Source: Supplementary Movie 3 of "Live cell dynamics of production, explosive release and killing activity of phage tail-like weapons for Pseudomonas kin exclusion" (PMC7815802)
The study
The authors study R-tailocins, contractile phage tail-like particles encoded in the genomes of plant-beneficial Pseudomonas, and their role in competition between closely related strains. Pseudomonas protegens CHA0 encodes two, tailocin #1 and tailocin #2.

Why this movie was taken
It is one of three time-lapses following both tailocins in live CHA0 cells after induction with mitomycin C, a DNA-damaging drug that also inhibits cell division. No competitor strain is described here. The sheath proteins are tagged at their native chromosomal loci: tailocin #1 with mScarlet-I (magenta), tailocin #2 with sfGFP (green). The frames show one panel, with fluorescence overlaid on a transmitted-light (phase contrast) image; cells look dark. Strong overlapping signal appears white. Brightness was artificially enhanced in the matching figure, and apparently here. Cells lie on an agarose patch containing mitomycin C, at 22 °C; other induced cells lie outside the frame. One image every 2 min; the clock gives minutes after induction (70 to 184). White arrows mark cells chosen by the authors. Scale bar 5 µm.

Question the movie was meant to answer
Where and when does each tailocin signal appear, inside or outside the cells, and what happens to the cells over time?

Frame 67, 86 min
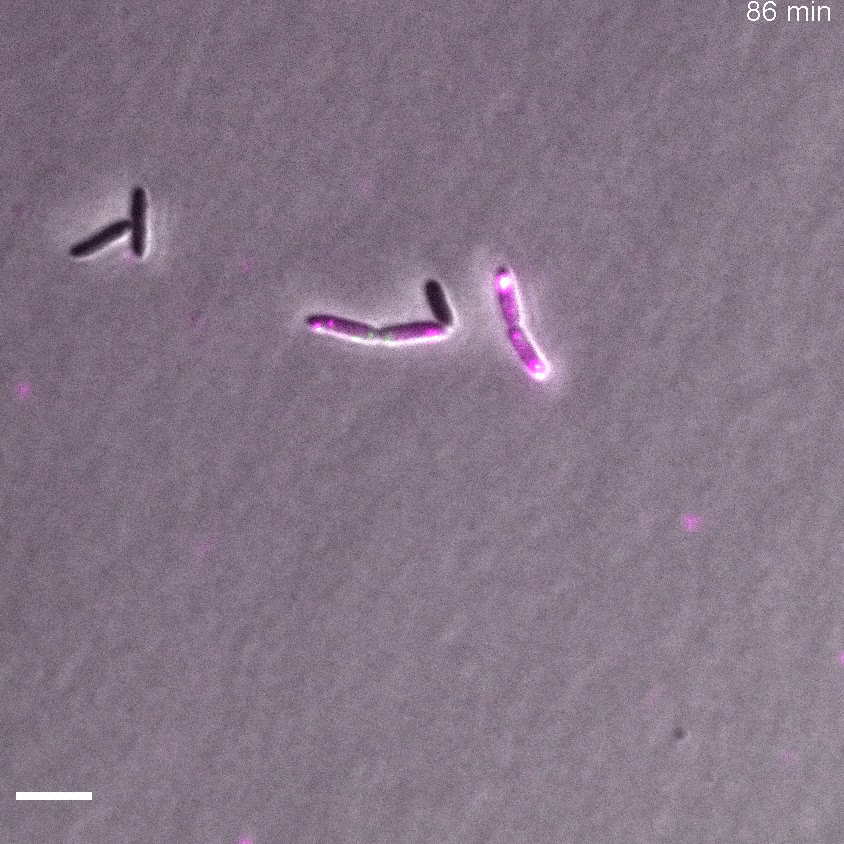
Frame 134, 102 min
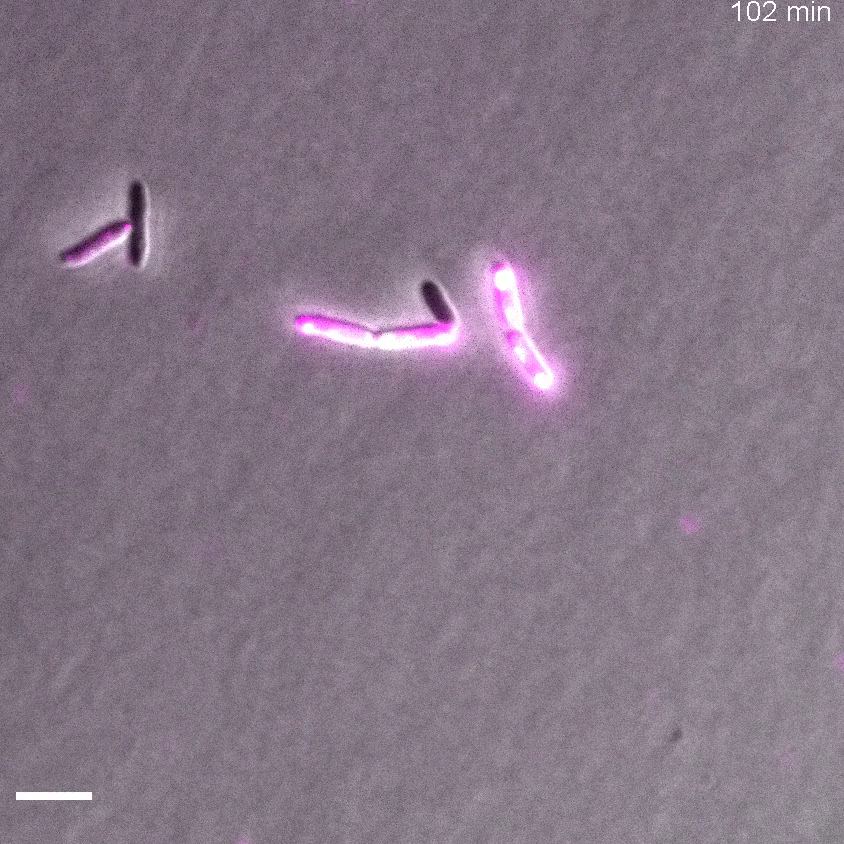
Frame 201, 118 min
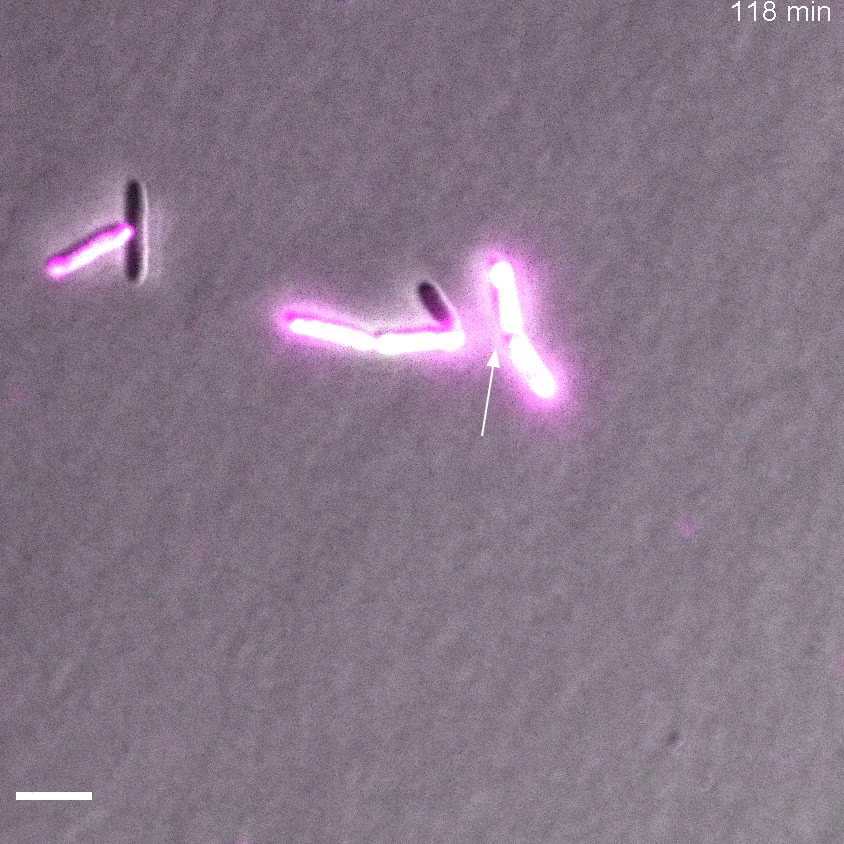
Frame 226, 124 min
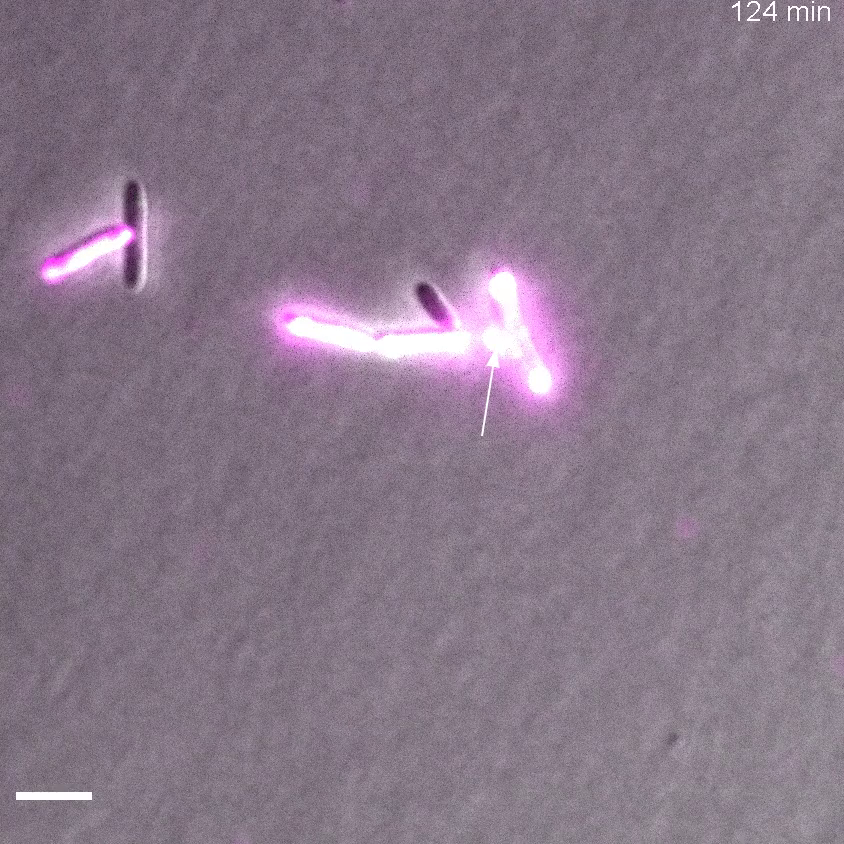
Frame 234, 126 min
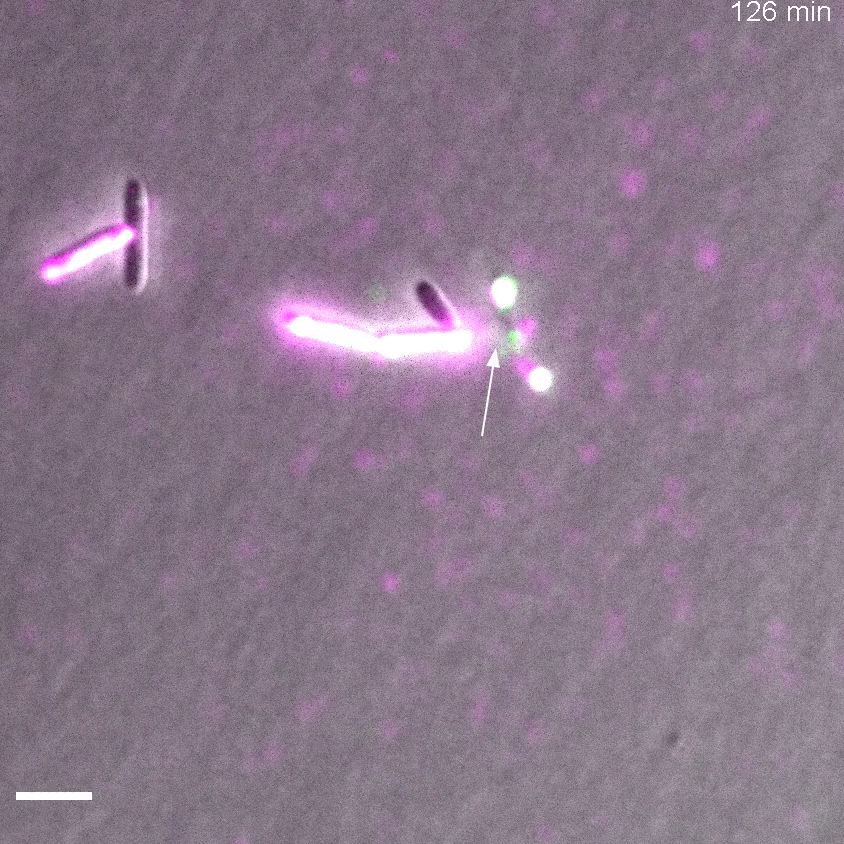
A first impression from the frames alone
One cytoplasm sorts two tailocins into different places. Seen: in the pair, tailocin #1 is brightest toward the outer poles (about 80 to 86 min), while tailocin #2 foci sit beside the shared septum. The earlier notes report the same separation at lower gain in Supplementary Movie 2. In the lone rod, tailocin #2 forms clusters while tailocin #1 fills more of the length. Established elsewhere: dense nucleoids exclude large assemblies. Inference: simple exclusion should put both types in the same gaps, so different sites suggest homotypic clustering, different nucleation sites, or old-pole versus new-pole preference.

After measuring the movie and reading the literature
Two tailocins share some clusters, not all
In six drug-treated Pseudomonas cells, two phage-tail-like weapons gathered at a shared cell end in each, clearly in five, while three cells also had clusters of only the second weapon, so the two are neither cleanly sorted nor fully mixed.

The cause of any difference between the two tailocins cannot be tested here: there is no nucleoid stain, pole age, tag swap or unfused control. What can be tested is where the signals lie, in six cells.

In the joined pair the first reader's pattern is in the overlay. At 86 min green-excess foci sit about 0.6 µm either side of the septum, while magenta-excess maxima sit 3.4 and 4.1 µm away; early frames show no peaks. An overlay shows only the locally dominant signal. Fig. 4b separates the channels for the same pair: sfGFP forms foci at both outer poles and in the moving focus, matching mScarlet, and septum-side foci with no mScarlet focus. Half the contrast survives, in 2 of 2 cells.

The lone rod does not support the claim. Both tailocins form compact foci at the same poles, and the impression that #1 fills the rod follows red saturation. In Movie 1 at lower gain, #2 is the spread signal.

Movie 2 appears to be the same pair, from geometry, clock and lysis at 140 min, so it is no replicate. In Movie 4, matching differs between two cells: 18 of 25 green focus observations match red in the right cell (null 20%), but only 4 of 17 in the left (null 13-14%), which keeps a #2-only focus near mid-length. Across Movies 4 and 5, 41 of 71 green foci match and 30 do not; one of eight frames is at chance, and frames of one cell are not independent. Movie 4 also has #1 foci at the septal side.

So a strict pole-versus-septum split is seen in 0 of 6 cells; a shared polar site clearly in 5 of 6; a #2-only focus in 3 of 6. Misregistration, about 0.3-0.4 µm, is too small to explain the split, and varying green-to-red ratios argue against simple bleed-through.

The best explanation, about 55%, is partly shared sites with unequal loading that varies between cells. That nucleoid-free gaps set these sites is inferred from single aggregating proteins in E. coli (PMC4123723). Type-specific clustering of #2 stays open at about 25%; the tag on #1 alters its structure and activity.

The paper plots the difference in Fig. 4a,b but discusses both tailocins together. Supplementary Fig. 3 shows this strain at too low a magnification to help. What is left is modest: some #2-only foci, in a few cells.

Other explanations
1. Type-specific clustering or nucleation of #2. For: #2-only foci in 3 of 6 cells, 30 of 71 unmatched green foci. Against: 41 of 71 shared; the right cell of Movie 4 shares 18 of 25. About 25%; untested.
2. Tag or aggregation artefact. Tagged #1 is more compact and less active; a reviewer asked for unfused controls. About 10% as the main cause; cannot be excluded.
3. Strict old-pole versus new-pole preference. Pole age is unknown. Against: #2 at both outer poles of the pair; #1 septal foci in Movie 4; a #2-only focus at mid-length. About 5%.
4. Misregistration. Real, 0.3-0.4 µm in Movie 2, but about ten times too small; correcting it in Movie 4 did not change matching (18 of 25 with or without). Under 3%.
5. Display and saturation. Explains the lone-rod contrast and the missed polar #2 in the pair, not the missing septal #1 in Fig. 4b.
6. Bleed-through making false polar green. Movie 4 frame 104 green/red peaks: 76/248 and 140/247 at poles (red near clipping), 88/78 septal side, 69 against about 13 mid-cell. No fixed ratio fits; a small contribution remains possible.

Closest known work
Nearest opened: PMC7815802 (source, opened). Same cells; Fig. 4a,b shows both tailocins at poles and unequal distributions. Left as new: only the explicit statement that some foci are #2-only and that matching varies between cells.
PMC4123723 (opened, passages): self-aggregating GFP-tagged proteins in E. coli go to one or both poles depending on expression rate, consistent with aggregation plus nucleoid occlusion. Same: polar or multi-spot patterns without a dedicated address. Differs: single proteins, not two particles in one cell.
PMC10598620 (opened, passages): review by the same group; central assembly, then poles; no comparison of types in the passages read.
PMC5966378 (abstract only): nucleoid occlusion of large complexes at a pole; one substrate, chaperone-driven.
PMC2957392 (abstract only): two labels partly coincide in E. coli aggregates; overproduced protein and chaperone.
PMC9067925 (abstract only): jumbo phage particles form bouquets at defined sites; one phage with a phage nucleus.

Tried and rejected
My first reading, 'mostly shared', was narrowed: a per-cell test on the 8 distinct Movie 4 images (frames 60-117) supported it in 1 of 2 cells (right 18 of 25; left 4 of 17), over tolerances of 3-6 px and with or without a 1.2 px correction. R-G maps as a colocalisation measure: rejected, they erase green under magenta. Focus detection in the Movie 3 overlay: dominated by the phase halo, so only polar rod peaks checked by eye were used. Registration on post-lysis debris: Movie 4 1-1.4 px, Movie 5 about 0.3 px; rough, as debris composition differs. Axis correlation in Movie 4 is low, r = 0.26-0.32: against full sharing, though clipped #1 poles and diffuse #2 contribute. Upper-left cells of Movie 3 saturate and were not scored.

